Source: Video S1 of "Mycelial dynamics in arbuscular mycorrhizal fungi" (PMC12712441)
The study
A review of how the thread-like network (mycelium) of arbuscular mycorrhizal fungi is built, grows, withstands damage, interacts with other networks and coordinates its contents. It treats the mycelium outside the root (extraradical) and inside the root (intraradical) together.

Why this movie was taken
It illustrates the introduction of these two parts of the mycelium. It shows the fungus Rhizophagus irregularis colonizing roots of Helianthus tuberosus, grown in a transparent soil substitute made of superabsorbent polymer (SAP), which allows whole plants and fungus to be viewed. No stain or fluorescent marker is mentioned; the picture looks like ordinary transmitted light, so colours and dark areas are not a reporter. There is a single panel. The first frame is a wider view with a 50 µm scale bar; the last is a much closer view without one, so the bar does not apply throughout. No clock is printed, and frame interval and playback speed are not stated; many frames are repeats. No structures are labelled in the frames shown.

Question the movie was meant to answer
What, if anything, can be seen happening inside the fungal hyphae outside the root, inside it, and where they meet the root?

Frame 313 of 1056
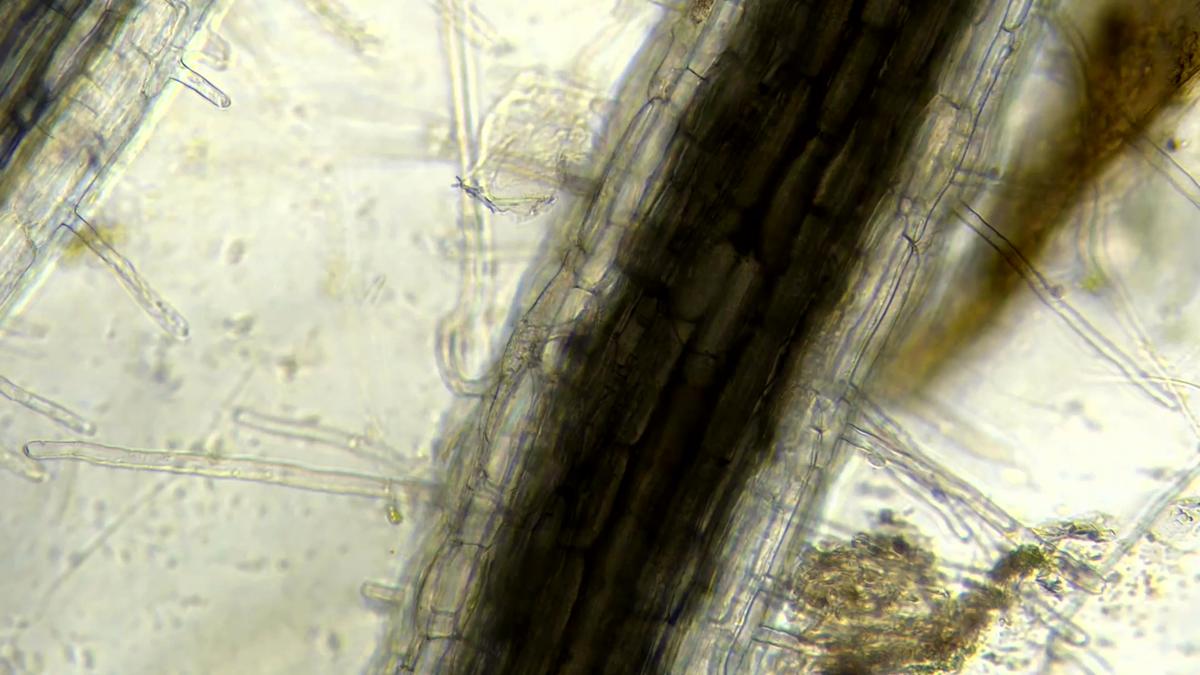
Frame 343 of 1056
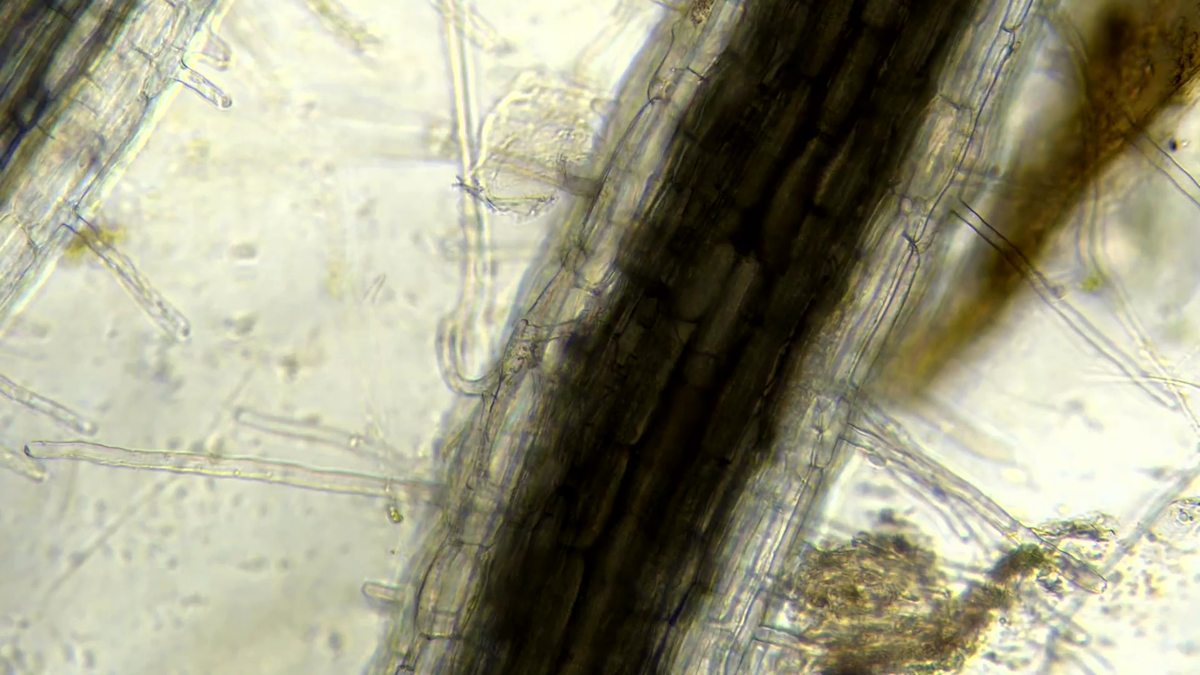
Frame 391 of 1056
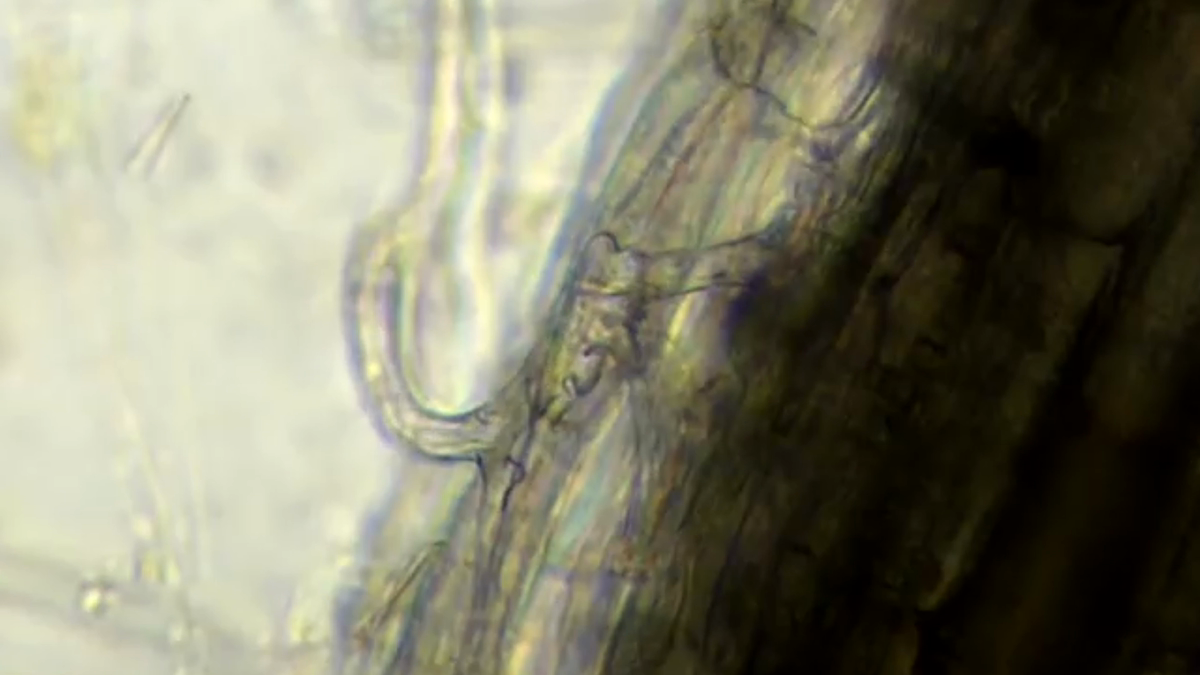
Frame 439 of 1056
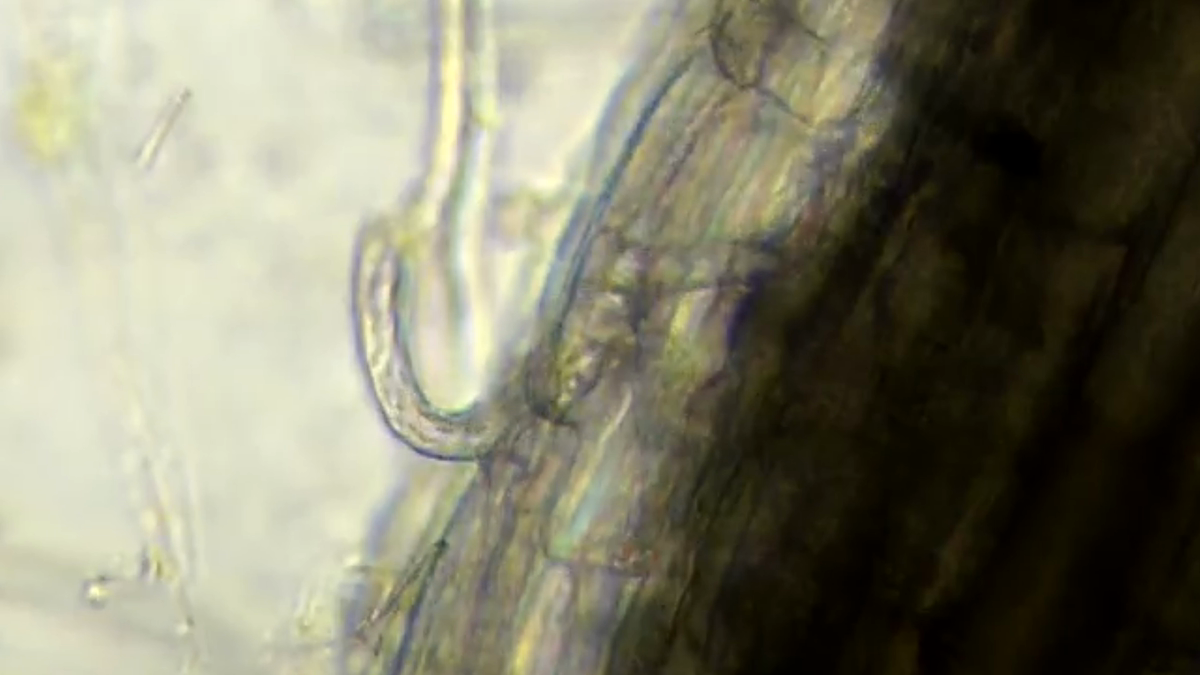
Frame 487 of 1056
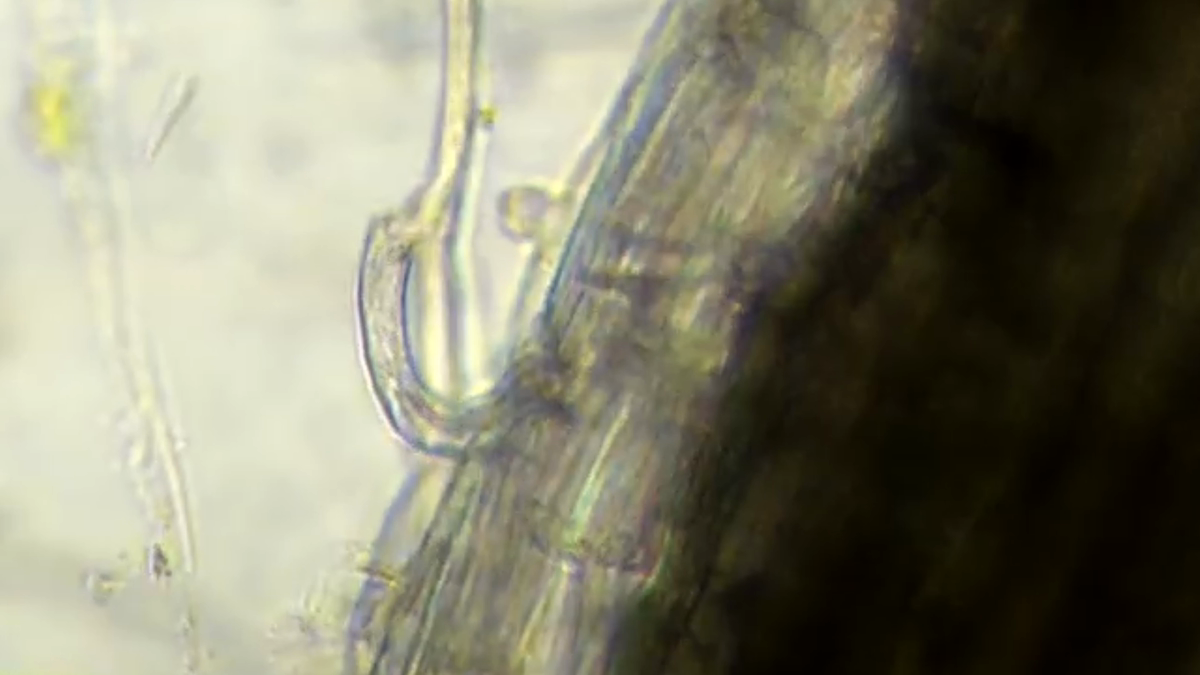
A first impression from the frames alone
One stream of hyphal contents crosses the living root boundary from inside to outside. Seen: granular patches move outward from near the dark cortex, through the outer tissue, across the outer wall line and around the hook, at about 0.1 to 0.2 µm per frame. The direction stays the same while focus moves both ways, and neighbouring plant walls stay still. Known: the fungal network is aseptate, so continuity is expected, but most flow measurements come from extraradical hyphae on plates. Inference: one hypha is continuous through an entry site in an unstained, whole-root preparation, so the entry point is an open conduit. The opening itself is not resolved, and the inner path has faint gaps.

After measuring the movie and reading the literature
Fungal contents stream outward through a root boundary
At the one root entry site filmed, grains inside a fungal thread drift outward on both sides of the root surface, which fits the paper's own statement that the movie shows the inner and outer fungus sharing contents.


What could not be tested comes first. No marker or depth stack exists, so the open passage through the wall, the cargo and the cause of flow remain inferred. There is one root, one entry site and no second movie.

What is seen. In the close view the plant tissue is almost still while a band of changing texture runs from beside the dark cortex, along paired lines, down a column inside the epidermis, across the root edge and around the hook. Flow arrows along it point outward, with a thin stretch beyond the paired lines. In six segments and eight windows, 43 of 48 segment-windows move outward and none inward; control lines in plant and background score 2 of 40, both during refocusing. Displacement grows with lag in the deep segment, column, crossing and hook, and shuffling the frames removes the signal. Speeds on the two sides are similar, about 0.5-0.9 px per frame, but lower in the paired lines. The hook also moves outward in the earlier wide view. The first reader's refuting outcome, independent or opposite motion across the wall, did not appear.

What went against it. Inside the root only 345 of 645 small patches are clearly outward, 267 are undecided and 33 are inward. That inward share is below the control share, but it means direction inside rests on pooled segments. The paired lines pass in only 5 of 8 windows. During the focus sweep, frames about 440-600, most inner segments give no valid direction, so constancy through refocusing is shown only outside the root. A short backward trace in the column is unexplained.

Meaning. The best reading is one hypha continuous through this entry, streaming outward while filmed. Aligned plant streaming or a root hair is unlikely: deep, crossing and hook segments share direction and speed, and the tube has a joint and a continuation.

Novelty. This is the paper's own point. Video S1 is captioned "Cytoplasmic continuity between the extraradical and intraradical mycelium" and is cited for a single interconnected cell. All six figures and the supplement were opened; none adds to it. The nearest separate paper, PMC11882455, measured two-way flow in most of 1,600 plate videos. What remains is a small detail: mainly outward detectable flow at one entry, with return flow not excluded. Longer, clocked recordings of several entries would settle whether that is usual.

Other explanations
- Plant streaming that happens to line up with the hook. For: no plant membrane marker; the column lies in epidermal tissue; the band thins beyond the paired lines. Against: crossing, hook and deep segments move the same way at similar speed. About 0.06.
- The hook is a root hair. For: hairs lie nearby and the tube is about 8 µm wide. Against: it has an elbow joint and runs on as a second tube, and motion continues inward of the epidermis. The caption names the fungus. About 0.03.
- Drift, focus or compression. For: compression jumps every 24 frames; refocusing gives false shifts in tissue. Against: controls 2 of 40, or 0 of 35 in steady focus; shuffling removes the signal. About 0.01 for the whole signal; it does explain the inner readings in frames 440-600.
- Two-way flow with only the stronger direction detected. For: most plate videos of *Rhizophagus* are two-way; a backward trace exists; nearly half the inner patches are undecided. Against: 0 of 48 segment-windows inward. Not excluded, about 0.35. It would leave continuity intact.

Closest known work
- PMC12712441 (source; opened). Same movie and same claim of continuity. Left over: outward direction and approximate speed at this one site.
- PMC11882455 (opened, passages). Nearest separate paper: bright-field kymographs of flow in *Rhizophagus* hyphae outside the root on split plates, simultaneously two-way in most of 1,600 videos. Same streaming and method. Differs: plates rather than a root entry, and no mostly one-way case at an entry.
- PMC11808451 (AMSlide; opened by word search only). No match for streaming, cytoplasmic flow, intraradical, bidirectional or entry.
- Ten searches showed no title or opening reporting flow measured through an entry. This is a limited search. Paré et al. 2022 was not found or read.

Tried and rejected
- A velocity estimator limited to ±0.5 px/frame hit its limit and gave mixed signs; replaced by a wider range.
- Reused or mirrored footage: no duplicate frames found among ten frames checked.
- My earlier wording that almost all measured patches are outward was wrong inside the root: 345 of 645. Withdrawn.
- My earlier statement that the wide view was untested: the hook has now been tested there and is outward.
- The backward trace was followed in kymographs and enlarged frames and could not be assigned to return flow, a side branch or an oblique path.
- Automatic reading of the scale bar failed, so micrometre speeds are approximate. Speed per second cannot be given.

